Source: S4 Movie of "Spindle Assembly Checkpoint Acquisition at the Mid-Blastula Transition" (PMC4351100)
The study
The authors use early zebrafish embryos to ask when the spindle assembly checkpoint, which delays mitosis when chromosomes are not properly attached to spindle microtubules, works during development and what controls this.

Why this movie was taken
It is one of four movies comparing untreated and nocodazole-treated embryos before the mid-blastula transition. The embryo was injected at the 1-cell stage with PCNA-GFP and Alexa 647-Histone H1 proteins, and treated with nocodazole, which depolymerises microtubules, at about 2 h post fertilization. Only the PCNA-GFP channel is shown, in greyscale, as a single panel. PCNA is a replication factor: it is concentrated in the nucleus when the nuclear envelope is intact and spreads through the cytoplasm when the envelope breaks down. Images for this experiment were taken at about 2.5–3 h post fertilization, one per minute, with a 20x objective, as maximum projections of 10 planes 10 µm apart. The printed clock runs from -00:18 to 00:21, read as minutes from the one-minute interval; what time zero marks is not stated. No scale bar is visible.

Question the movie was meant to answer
With microtubules disrupted, how does the nuclear PCNA-GFP signal behave over time, and how long do any periods of dispersal last?

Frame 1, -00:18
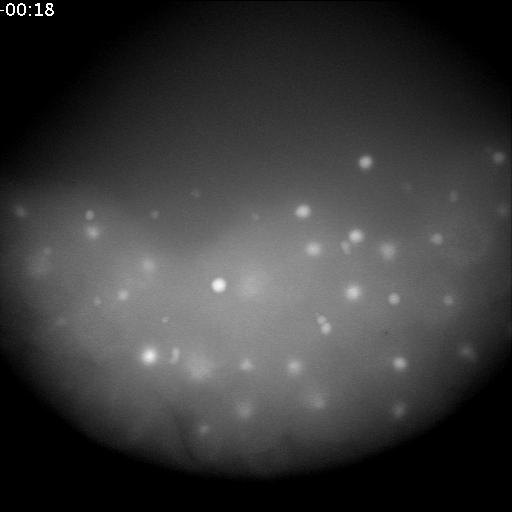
The cells here are early zebrafish blastomeres, which before the mid-blastula transition cycle rapidly between DNA replication and mitosis with almost no gap phases. In other work these cycles last roughly 15 minutes and run nearly in synchrony on maternal stores. In interphase, nuclear pores import PCNA-GFP. At mitotic entry Cdk1 activity drives envelope breakdown and releases it, and envelopes re-forming after mitotic exit let it reaccumulate, so the dispersed interval approximates the length of mitosis.

Nocodazole removes the microtubules that kinetochores need. An effective spindle checkpoint would restrain APC/C, preserve cyclin B and prolong dispersal; a silent one would let the cell-cycle oscillator carry the embryo back to interphase on time, despite unsegregated chromosomes.

At this moment many blastomeres are in interphase: PCNA-GFP is concentrated in dozens of discrete bodies above a hazy cytoplasmic pool, so import is working and envelopes are intact. Their brightness varies, partly through depth and blur in the projection. Some bodies are small, elongated or paired, probably because scattered chromosomes were enclosed separately after an earlier mitosis without a working spindle. Karyomeres, the separate chromosome-containing vesicles normal in early embryos, are an alternative. One frame cannot yet show synchrony or checkpoint activity.

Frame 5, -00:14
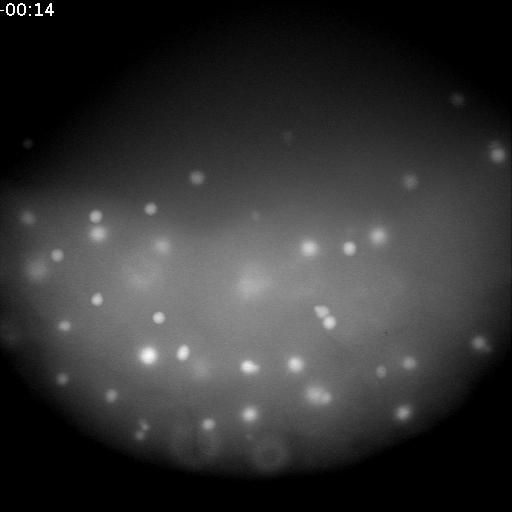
The blastomeres are out of phase: some enter mitosis while others are still building up nuclear PCNA-GFP. The brightest central nucleus loses its signal between -00:17 and -00:16. Over the next two minutes several nuclei in the neighbouring region follow, some dimming for a frame before vanishing. Such rapid loss fits envelope breakdown, probably Cdk1-driven, better than slow export, though drift out of the imaged depth could mimic single cases. Breakdown therefore occurs despite nocodazole, as expected, because the spindle checkpoint acts only later.

Elsewhere, many faint, small nuclei grow and brighten, and an elongated one becomes rounder, consistent with import into recently formed envelopes. This corrects my first reading: much of the dimness and small size reflected early interphase, rather than depth or fragmentation. One touching pair brightens without merging, so separate chromatin compartments or incompletely fused karyomeres both remain possible. None of the dispersed nuclei has clearly re-formed, so mitotic duration cannot yet be measured.

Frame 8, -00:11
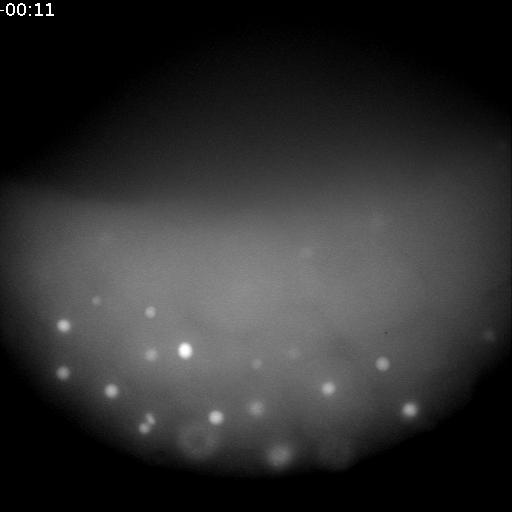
Mitotic entry now crosses the embryo in order: nuclei in the central and far regions lose PCNA-GFP first, while many toward the near margin are still importing it. My earlier "out of phase" is better read as a graded stagger, resembling the metasynchronous waves described in other early zebrafish embryos. Neighbours probably share similar Cdk1 clock phases; this movie cannot tell whether a signal also spreads between them. Because the wave persists in nocodazole, it probably does not need an intact microtubule network.

Most nuclei fade within one to two minutes, consistent with envelope rupture followed by dilution into the cytoplasm, though one very bright nucleus declines over about three. Touching bodies in one pair disperse nearly together, suggesting shared cytoplasmic timing. Close to the margin, an oval nucleus keeps brightening, so its envelope is intact.

The region that dispersed around -00:16 shows no re-formed nuclei about five minutes later. That is only a minimum for mitosis, not yet evidence of checkpoint delay.

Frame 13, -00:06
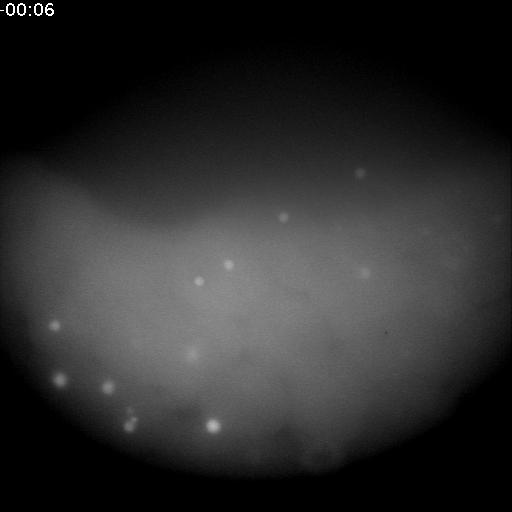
The earliest blastomeres are leaving mitosis while the last are only entering it. Small nuclei reappear faintly in the central and far regions at -00:07 and brighten within a minute, as expected when new envelopes close around chromatin and resume PCNA-GFP import. This territory dispersed between about -00:17 and -00:14, so mitosis lasted roughly 7–10 minutes there. The bright central nucleus lost at -00:16 has a successor close to its old position at -00:06, about 10 minutes later; the companion histone recording shows one chromatin mass persisting between them. These cells therefore exit despite nocodazole, which argues against sustained checkpoint arrest. A modest delay can be excluded only by comparison with untreated embryos.

On one side of the near margin, nuclei disperse by about -00:09. On the other, they hold their signal until -00:07, then dim together, probably beginning breakdown. The bright oval nucleus shrinks and fades over about four minutes, slower than its neighbours; gradual envelope leakage, PCNA held on chromatin or sinking from focus could explain this. The touching pair now resolves into three bodies that dim together, favouring separate chromatin compartments in one cytoplasm.

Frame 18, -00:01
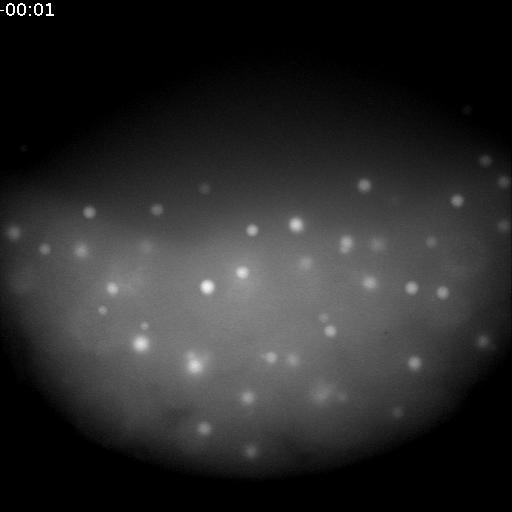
Mitotic exit now spreads through most of the imaged blastomeres, each rebuilding import-competent envelopes despite nocodazole. Nuclei in the central region and on one flank reappear first, those on the other flank follow around -00:04, and those toward the near margin mostly from -00:03. The earliest become markedly larger and brighter within about five minutes, consistent with PCNA-GFP import and probably early S phase.

Near-margin nuclei that dispersed by about -00:09 have successors by -00:03 to -00:01, so dispersal there lasted at least about 6–8 minutes. This agrees with the earlier regional estimate and further weakens the case for sustained arrest. The last-entering group finishes fading around -00:03 and has not clearly returned. One signal beside it dims, then recovers at nearly the same place; incomplete dispersal or a neighbouring nucleus re-forming could explain this.

Several large nuclei now have small companions. Two of these appear where neighbouring nuclei dispersed later than the large ones, at about -00:11 and -00:07, so they are probably whole nuclei returning later rather than fragments. Their chromatin is already a separate mass in the companion histone recording. Separately enclosed chromatin or unfused karyomeres remain possible for the others.

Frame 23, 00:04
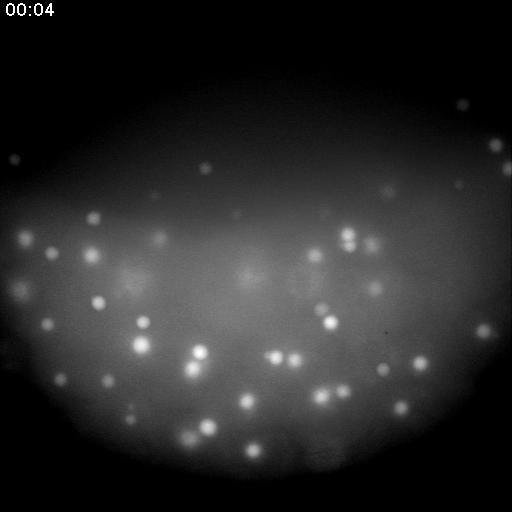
The first blastomeres to exit mitosis are now entering the next one, while the last are only just returning to interphase, so the cell-cycle oscillator has completed a full turn in nocodazole. One central nucleus loses its PCNA-GFP by 00:00. Its bright neighbour dims at 00:01 and is gone at 00:02, and several nuclei in the far region and on one flank follow by 00:04. This territory first dispersed around -00:17 to -00:14 and rebuilt nuclei from -00:07, giving roughly 7–10 minutes of interphase and a breakdown-to-breakdown period near 16–18 minutes, again by region. That resembles the cycles of about 15 minutes known from other work, as expected if cyclin B is destroyed and resynthesised without strong checkpoint restraint.

Near-margin nuclei are still importing, enlarging and brightening, so the wave keeps its order. The last-entering group reappears faintly at about 00:02, some 5–9 minutes after fading, so these cells exit too. Adjacent nuclei there brighten together without fusing, consistent with separately enclosed chromatin.

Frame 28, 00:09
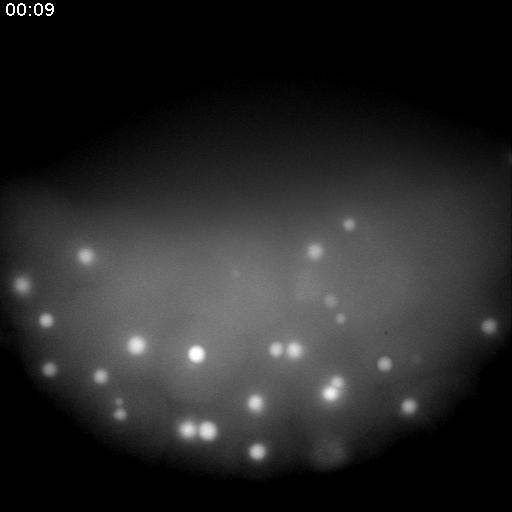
The second mitotic wave advances toward the near margin, as blastomeres there continue interphase. Far-region nuclei and several on one flank lose PCNA-GFP by about 00:07; two flank nuclei farther in dim at 00:07 and have almost vanished by 00:08. One central nucleus fades from 00:07 and leaves a broad haze around its position. That fits envelope rupture and spread of PCNA-GFP into the cytoplasm better than loss of focus.

Its close neighbour stays intact and very bright at 00:09. This corrects my reliance on adjacency: bodies touching in projection need not share a cytoplasm, and some pairs may be separate blastomeres at different depths.

Other central nuclei shrink over two to three minutes, probably beginning breakdown, while near-margin nuclei remain import-competent. One faint central spot appears at 00:09, possibly the first re-forming nucleus, roughly 7–9 minutes after dispersal began there. If confirmed, the second mitosis would resemble the first, with no growing delay.

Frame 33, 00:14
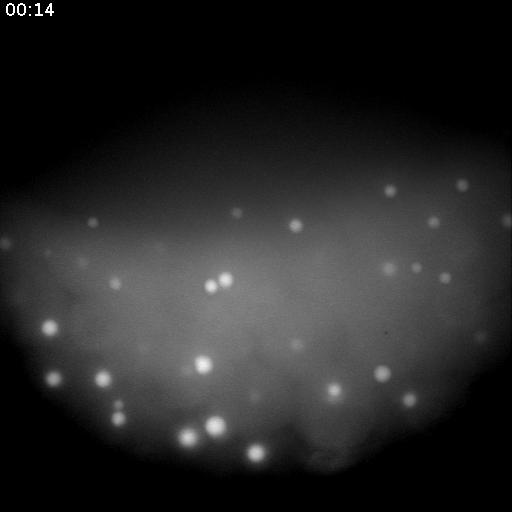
Blastomeres now leave their second mitosis in the far region while those nearer the margin enter it, so the cycle keeps turning in nocodazole. The faint central spot is confirmed as a re-forming nucleus: it brightens from 00:10, a companion joins at 00:11, and both accumulate PCNA-GFP while drawing closer without merging. Many small nuclei follow in the far region and on both flanks from 00:11 to 00:14. Regional dispersal again lasts about 7–10 minutes, and exit-to-exit time is roughly 16–17, so these cells show no growing mitotic delay and no sustained checkpoint arrest.

Toward the margin, one bright nucleus fades sharply within a minute, whereas others decline over three to four, probably through gradual envelope leakage. Two adjacent pairs lose their members minutes apart, reinforcing doubt that neighbours in projection share one cytoplasm; differing envelope stability is another explanation. The brightest nucleus only starts dimming at 00:14, and most nuclei at the margin itself remain import-competent.

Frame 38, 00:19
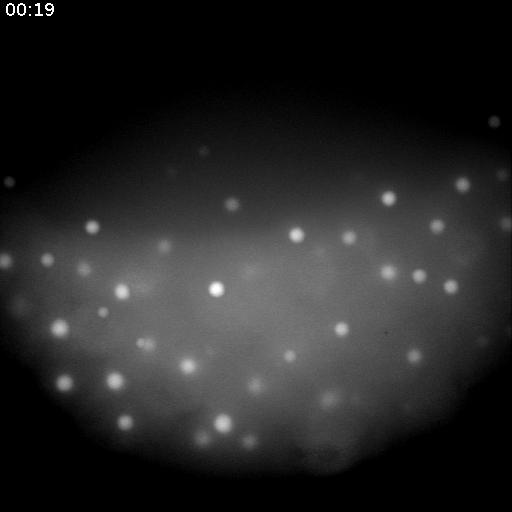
Mitotic exit moves inward from the far region while the last near-margin blastomeres enter their second mitosis. Far and flank nuclei keep importing PCNA-GFP, and new ones appear farther in from 00:15 to 00:19. They include an adjacent pair, probably two neighbouring nuclei drifting past one another, because the nuclei beside this site were already separate and dispersed a few minutes apart, at about 00:08 and from 00:10. At the margin, two bright nuclei fade from about 00:16, and the largest clearly dims only at 00:19.

The re-formed central pair uncouples: one member dims sharply at 00:17 and is gone by 00:18, while the other stays intact and brightens. They move apart beforehand, arguing against fusion. The lost nucleus had been visible for about eight minutes, much as long as its previous interphase, and in the companion histone recording its chromatin stays in place and brightens at 00:18, as condensing chromosomes would. Third mitotic entry is therefore likelier than drift out of depth or rupture of a fragile envelope. A small near-margin companion likewise disappears before its larger neighbour.

The previously brightest nucleus collapses by 00:15 as a body beside it brightens, so neighbours in projection can be in opposite phases. Continued exit still argues against sustained checkpoint arrest.

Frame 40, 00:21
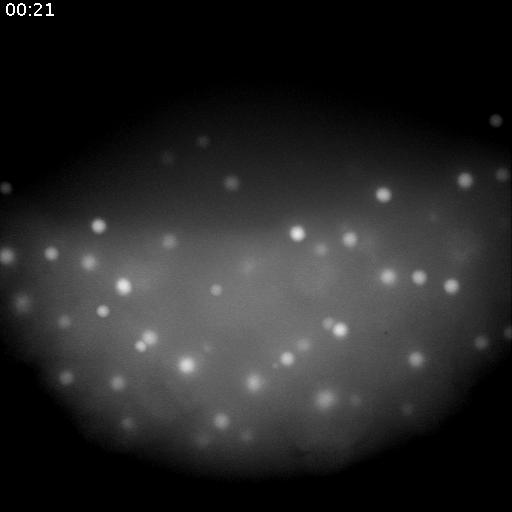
The oscillator appears to be starting a third mitosis in the earliest blastomeres while the last margin cells enter their second. The very bright central nucleus, probably the survivor of the re-formed pair, dims at 00:20 and is small and faint at 00:21, and two nuclei on one flank almost vanish. This makes third mitotic entry likelier for its partner's loss at 00:17. Central breakdown-to-breakdown time is thus roughly 17–20 minutes by region, not clearly longer than before.

On the opposite flank, near-margin nuclei fade over two to three minutes, fitting progressive envelope breakdown. Elsewhere, other nuclei brighten and new ones appear, some beside existing nuclei, as expected from continuing exit and import.

The movie ends before the last cells exit. Across two waves, regional dispersal lasted about 7–10 minutes despite nocodazole, arguing against sustained checkpoint arrest. Excluding a short delay still requires the untreated embryo.

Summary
Zebrafish blastomeres cycle between interphase, when intact envelopes import PCNA-GFP, and mitosis, when envelope breakdown releases it. Despite nocodazole, the embryo kept cycling in a graded wave from the central and far regions toward the near margin. Central and far nuclei dispersed mostly from about -00:17 to -00:14 and re-formed from -00:07. Near-margin nuclei dispersed between about -00:11 and -00:03, and most had successors by -00:01, with the last returning faintly at 00:02.

A second dispersal began centrally at 00:00, with nuclei re-forming from 00:09, and reached the margin from about 00:16. From 00:17 to 00:21 early central and flank nuclei appeared to start a third; in the companion histone recording the central chromatin stayed in place and brightened as PCNA-GFP left it. The probable driver is a Cdk1–cyclin B oscillator, which needs no attached chromosomes to continue unless the checkpoint restrains APC/C. Some paired and small companion nuclei may hold chromatin enclosed after failed segregation, but several were separate nuclei in different phases. Spindles were not visible.

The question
Nuclear PCNA-GFP rises and falls repeatedly with microtubules targeted by nocodazole, and dispersal ends wherever it can be followed to completion. Where chromatin in the companion histone recording links a nucleus to its successor, dispersal lasted about 8 minutes (mostly 6–10) in both waves. By region it lasted about 7–10 minutes (about -00:17 to -00:07, then 00:00–00:02 to 00:09–00:11). Frames -00:18, -00:11, 00:04, 00:14 and 00:21 show the alternation.

Sustained checkpoint arrest is unlikely. In the paper's untreated embryo, regional dispersal measured in the same way lasted about 8 minutes, against 9–9.5 here, so any delay is at most a minute or two. That compares one embryo each, sampled each minute, and slowly fading nuclei blur the start. Marginal second mitoses were unfinished. This agrees with reports that zebrafish cleavage cycles continue without delay when spindles are disrupted (PMC7290841).

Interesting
1. The wave stretches. Near-margin nuclei had breakdown-to-breakdown periods of about 21–27 minutes, against roughly 17–20 in the earliest blastomeres. Their longer interphase, up to about 16–20 minutes against 7–10, accounts for most of the difference, because dispersal was similar. This could reflect regional replication-checkpoint activity or cyclin supply; moderately sure. The untreated embryo had periods near 22 minutes, so the late values need not be a drug effect. Track single nuclei with and without Chk1 inhibition.

2. Nuclear number changes little. About 50–60 PCNA-GFP bodies are visible at -00:18, 00:04 and 00:21, and the number of chromatin masses in the companion histone recording stays level. In the untreated embryo both rise by about half or more after one mitosis. Failed segregation, as expected if nocodazole worked, fits best; fairly sure. Chromatin probably replicates without separating, raising ploidy, as in nocodazole-treated ascidian embryos (PMC7290841), but nuclear size does not show it: two early central and far nuclei have the same diameter late in successive interphases, and margin nuclei are wider only after a longer one. Measure DNA per nucleus and label membranes.

3. Adjacent nuclei can lose PCNA-GFP minutes apart, as in the central pair at 00:17–00:21. Those two were separate chromatin masses from the start and kept nearly the same lag through each cycle, which favours neighbouring cells with their own clock phases over a fragile envelope. Fairly confident; test with membrane and lamin markers at higher resolution.

